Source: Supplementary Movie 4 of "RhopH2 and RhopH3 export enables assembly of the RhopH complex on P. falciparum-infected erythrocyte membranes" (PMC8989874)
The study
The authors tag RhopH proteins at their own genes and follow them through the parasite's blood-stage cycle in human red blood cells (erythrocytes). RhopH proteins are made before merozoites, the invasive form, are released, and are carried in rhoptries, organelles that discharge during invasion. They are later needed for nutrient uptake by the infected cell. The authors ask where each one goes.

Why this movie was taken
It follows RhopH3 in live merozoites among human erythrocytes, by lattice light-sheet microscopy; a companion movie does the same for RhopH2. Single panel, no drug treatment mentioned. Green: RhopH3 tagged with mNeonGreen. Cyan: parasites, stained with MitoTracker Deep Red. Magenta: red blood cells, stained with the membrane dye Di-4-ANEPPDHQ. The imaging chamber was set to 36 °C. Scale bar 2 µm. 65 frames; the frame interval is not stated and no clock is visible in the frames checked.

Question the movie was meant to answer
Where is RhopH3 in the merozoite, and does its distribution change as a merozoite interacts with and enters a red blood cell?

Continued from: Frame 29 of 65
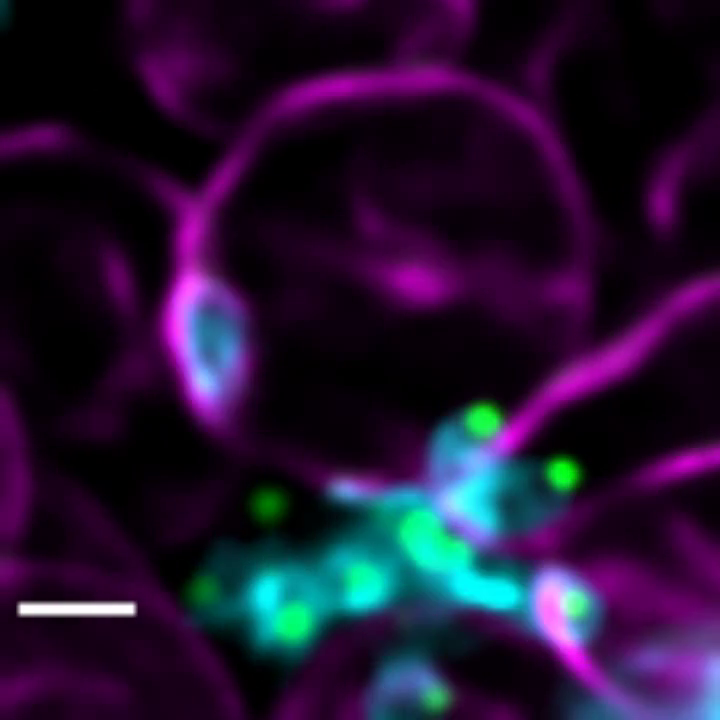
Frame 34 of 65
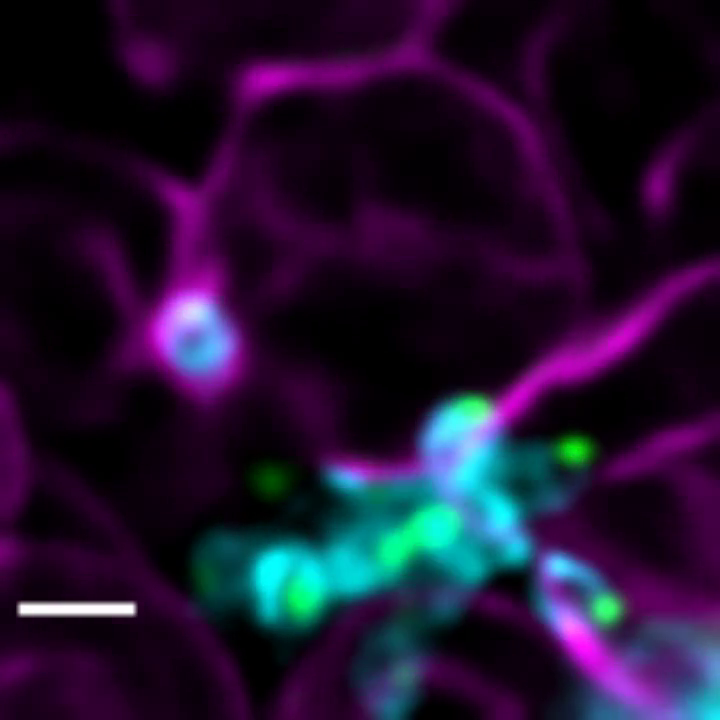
The invader, still inside its host, is either rounding up or turning end-on. It stays elongated against the host's flank until frame 32, then shortens from about 2 µm to nearly circular by frame 34. Newly entered merozoites are known to round up as they become ring stages, but rotation could look identical. Membrane dye still surrounds it, consistent with a vacuole, and no compact RhopH3 returns.

The host's smooth upper rim becomes angular at frame 33, with a corner and a peak meeting the neighbour above. Erythrocytes often crenate after invasion, so this could be an early sign, but adhesion or tilting is equally plausible; there are no distinct spicules.

Outside, the long RhopH3 patch resolves into two spots in frame 31 before merging again, supporting overlapping merozoites. The cleft merozoite's RhopH3 looks like a thinner cap by frame 34, probably from turning, without visible spread along the membrane. The rightmost merozoite opens out alongside the neighbour's edge with its RhopH3 spot on the far side, further evidence against apex-first entry.

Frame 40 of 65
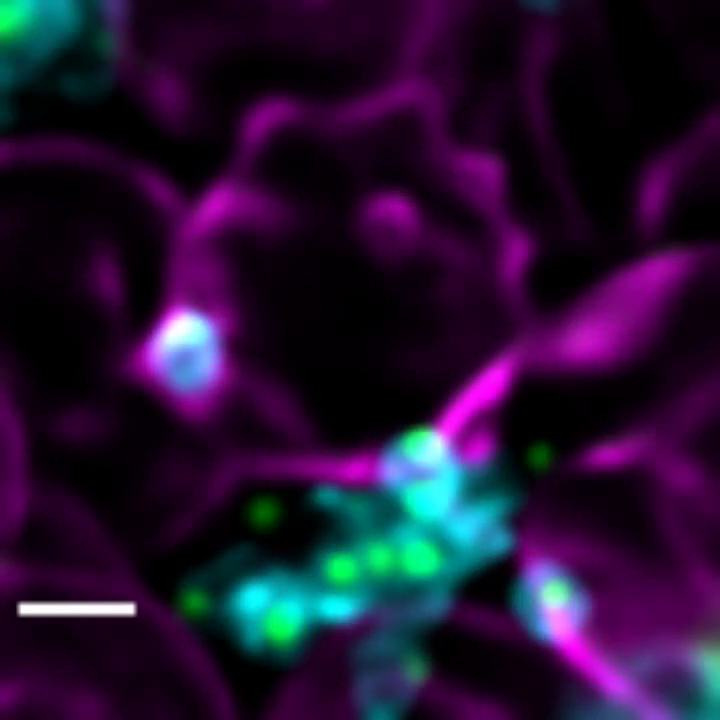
The invaded erythrocyte is crenating (echinocytosis), a change known to follow *P. falciparum* entry. Corners sharpen by frame 36, the flank away from the invader becomes scalloped over frames 37–38, and several blunt projections surround the cell by frame 40. A membrane ring appearing inside its outline at frame 37, then condensing into a bright spot, is probably a projection or fold seen end-on. That flank retracts by nearly 1 µm, while neighbouring cells stay mostly smooth, so a local response to invasion is more likely than a chamber-wide effect. Ion and calcium fluxes have been proposed as causes, and other imaging points to rhoptry material released into the host (PMC8206130); none is measured here. The angular rim in frame 34 now looks like early crenation.

The invader stays compact, modestly favouring rounding up over turning, and still shows no compact RhopH3.

The cleft merozoite keeps its bright RhopH3 cap toward this host, with membrane on both sides, but it does not advance. This suggests attachment without visible discharge. The long RhopH3 patch resolves into three spots, again supporting overlapping merozoites. Free merozoites pass the neighbouring cells over frames 36–39, and a further parasite cluster arrives at the edge of the field by frame 39, all with compact RhopH3.

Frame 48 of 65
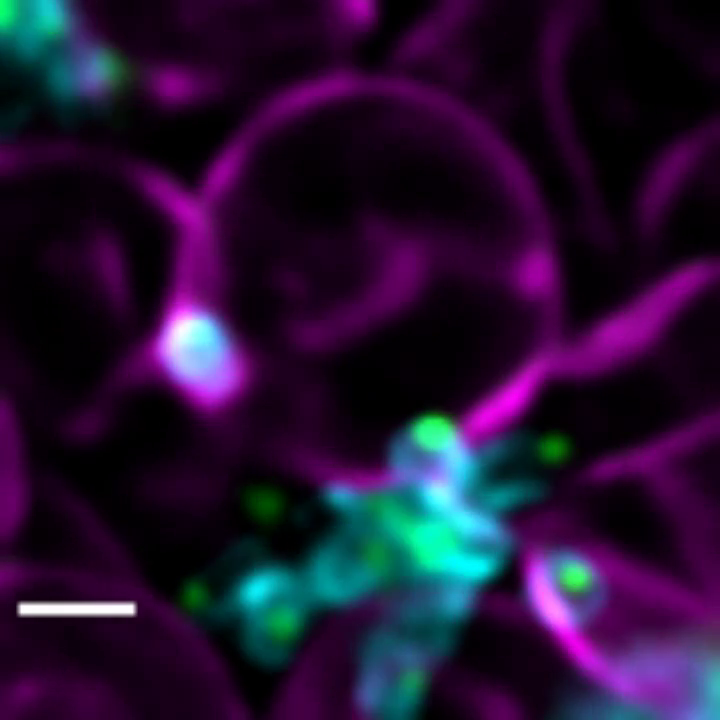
The invaded erythrocyte has recovered from crenation. Its projections persist through frame 41, but by frame 43 its upper rim and far flank form a smooth arc, and they stay smooth. The flank moves back out by about 0.6 µm, and a curved inner membrane fold appears, probably the returning dimple. A bright knob above the invader, gone by frame 47, may be a last fold. Echinocytosis after *P. falciparum* entry is known to reverse, probably as ion, volume or membrane balance is restored. Tilting could add to so abrupt a change, but the lasting rounding favours real recovery without lysis.

The invader stays compact and membrane-bordered against the flank, with no detectable RhopH3 on vacuole or host membrane.

The cleft merozoite now holds a rounder, brighter RhopH3 spot at its host-facing end, its body reaching past the membrane line. This could be a shallow indentation or overlap in depth. It advances little and its RhopH3 stays packed, so attachment appears stalled before discharge.

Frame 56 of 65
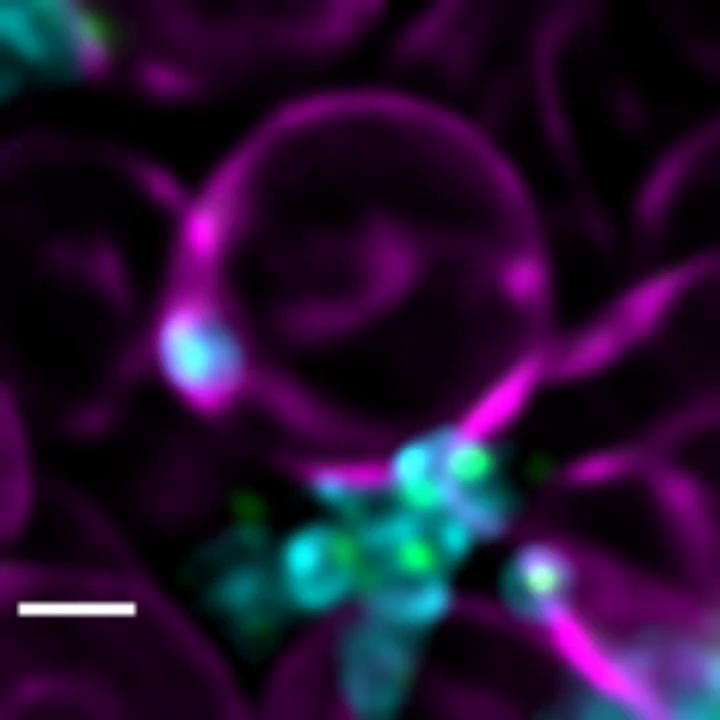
The cleft merozoite is losing its hold on the invaded erythrocyte without entering. Its RhopH3 cap faces the host through frame 52, then swings toward the cleft membrane. By frame 55 the body has dropped back and the spot lies about 1 µm from where it was, still compact. Host membrane now arcs past on the far side of it, so the deeper position in frame 48 was at most a shallow, reversible indentation. A failed tight junction would explain this, though turning or being pulled by the cluster could too.

The rightmost merozoite's RhopH3 repeatedly overlaps the end of a neighbouring membrane, but comes away in between and stays compact, suggesting pivoting on an adhesion.

The invaded host remains smooth, nearly circular and dimpled, so recovery is holding. The knob above the invader returns from frame 51 where two cells meet, making their touching membranes likelier than the residual crenation fold I proposed. The invader stays membrane-bordered, with no detectable RhopH3.

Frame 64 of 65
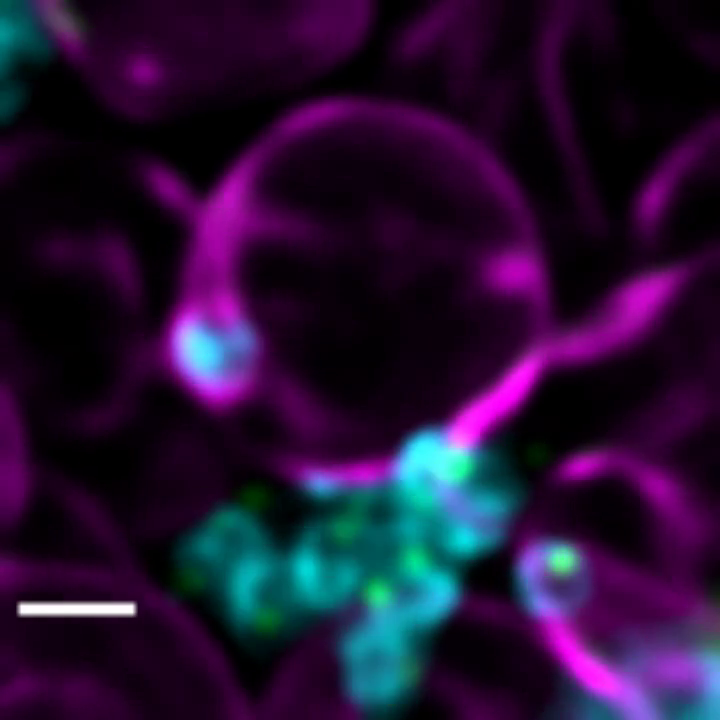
The new parasite remains inside its recovered host, and its body may be starting to reorganise. By frame 64 MitoTracker is concentrated on one side, with a dimmer hollow opposite, and membrane dye outlines most of the rest. This could be early ring-stage shaping, but rotation or a focal shift is as likely. No compact RhopH3 has returned, and any signal on vacuole or host membrane cannot be told from the membrane dye, consistent with discharge and dilution below detection.

The host stays smooth, but its dimple fades from frame 61 and is gone by frame 63, while the flank above the parasite broadens into two membrane lines. Tilting is likelier than swelling, since the outline barely grows.

Outside, the cleft merozoite's RhopH3 meets the cleft membrane and after frame 60 drifts only about a quarter of a micrometre beneath it, so it has kept or quickly regained contact without entering. Membrane dye rings the rightmost merozoite in frame 64, yet its RhopH3 stays compact, away from the membrane strand it touches. Wrapping or overlap is therefore likelier than invasion.

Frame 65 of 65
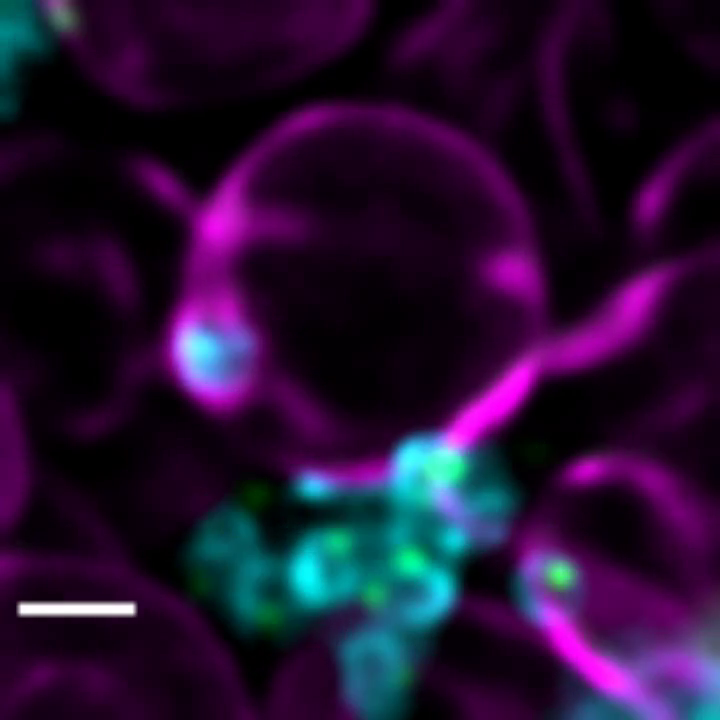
The system changes little in this last interval. The new parasite stays membrane-bordered at its host's flank, with MitoTracker still stronger on one side. One more frame of that asymmetry cannot distinguish early ring shaping from orientation. The two membrane lines above it draw together into a bright spot where the neighbouring cell touches, while the host's outline barely changes, which supports tilting and cell contact over swelling.

The cleft merozoite keeps its compact RhopH3 beneath the cleft membrane, shifted only about 0.2 µm, so it ends in contact but outside. Membrane dye no longer forms a clear ring around the rightmost merozoite, whose RhopH3 spot persists, so overlap now looks likelier than wrapping.

Across the movie, RhopH3 stays packed through egress and contact. In the merozoite that entered, the bright apical spot fades during entry to a faint remnant, last seen in frame 23. That fits discharge during invasion, partial at first, with focus affecting how much is seen. Bleaching is an unlikely cause, since the rightmost merozoite's spot stays bright to the end. The destination remains unresolved: no diffuse RhopH3 can be separated from the dyes on the vacuole or host membrane, so a diluted pool could be hidden. In other work the RhopH complex is deposited in soluble form in the new vacuole (PMC7840181), where it would be diffuse.

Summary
*Plasmodium falciparum* merozoites must leave one erythrocyte and enter another, and in known invasions rhoptry contents discharge during entry. Here merozoites, probably packed in a schizont through frame 6, burst apart by frame 7 and reached neighbouring cells by frame 8. One engaged the central erythrocyte apex-first (frames 9–11), its RhopH3 spot leading into a membrane notch roughly 1.5 µm deep. The spot fell to about a quarter of its frame 11 signal over frames 12–13 as the body moved inward, and a faint compact remnant was last seen at its leading end in frame 23. By frame 17 the parasite lay within the host outline, and by frames 24–25 it had turned and left the entry point bordered by membrane dye, probably in a sealed vacuole, though closure was never resolved. The host deformed during entry, relaxed, crenated (angular at frames 33–34, clear by frames 36–41), then smoothed by frame 43. The parasite became compact by frame 34 and stayed at the host's flank, through rounding up or rotation. Merozoites visible outside kept compact RhopH3 through repeated contacts. The frame interval is unstated, so durations and rates cannot be given.

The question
The movie answers partly. RhopH3 sits in compact spots at one end of merozoites, consistent with rhoptries (frames 7–11), and egress or contact alone does not visibly disperse it. In the one merozoite that entered, the spot leads into the host (frames 9–11) and fades sharply (frames 12–14). A weak remnant, roughly a fifth to a third of the frame 11 signal, is visible in frames 15–16 and again in frame 23, then is not detected. The loss is therefore large but stepwise, and focus or orientation contributes to its ups and downs. Packed spots outside the host persist to frame 65, so general bleaching is unlikely to explain it. This supports discharge during entry. RhopH3's destination remains unanswered from these frames: the faint signal around the parasite is no stronger than membrane dye could produce, so a diffuse pool can be neither shown nor excluded. A dilute vacuolar pool is plausible, because in other work the RhopH complex is deposited in soluble form in the new vacuole before reaching the host membrane (PMC7840181). This is a single invasion.

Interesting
1. RhopH3 fades while the merozoite is still entering (frames 11–14), yet a remnant outlasts the fade. This suggests that bulb discharge begins before vacuole closure and may not be complete at once. Another bulb protein, RON3, is likewise released onto the invaginating membrane during entry (PMC8206130). Moderate confidence, since defocus could shift the apparent onset. Faster volumetric imaging, summing RhopH3 through the whole parasite, with a tight-junction marker, would order these events.

2. The merozoite at the cleft faces the same host for many frames, perhaps indents it, then slips back about 1 µm with RhopH3 packed (frames 34–56). It may fail before forming a junction, or the invaded host may resist a second entry. Low confidence in either cause. Comparing attachment outcomes on invaded and uninvaded cells, with calcium and junction reporters, would test this.

3. Crenation appears after internalisation, reverses, and largely spares neighbouring cells (frames 33–43). Rhoptry release into the host has been proposed to start it, since it also occurs when internalisation is blocked (PMC8206130); a recoverable ion imbalance is an alternative. High confidence in the shape change, low in its cause. Relating RhopH3 loss to crenation across many contacts, with host calcium and volume imaging, could separate these explanations.

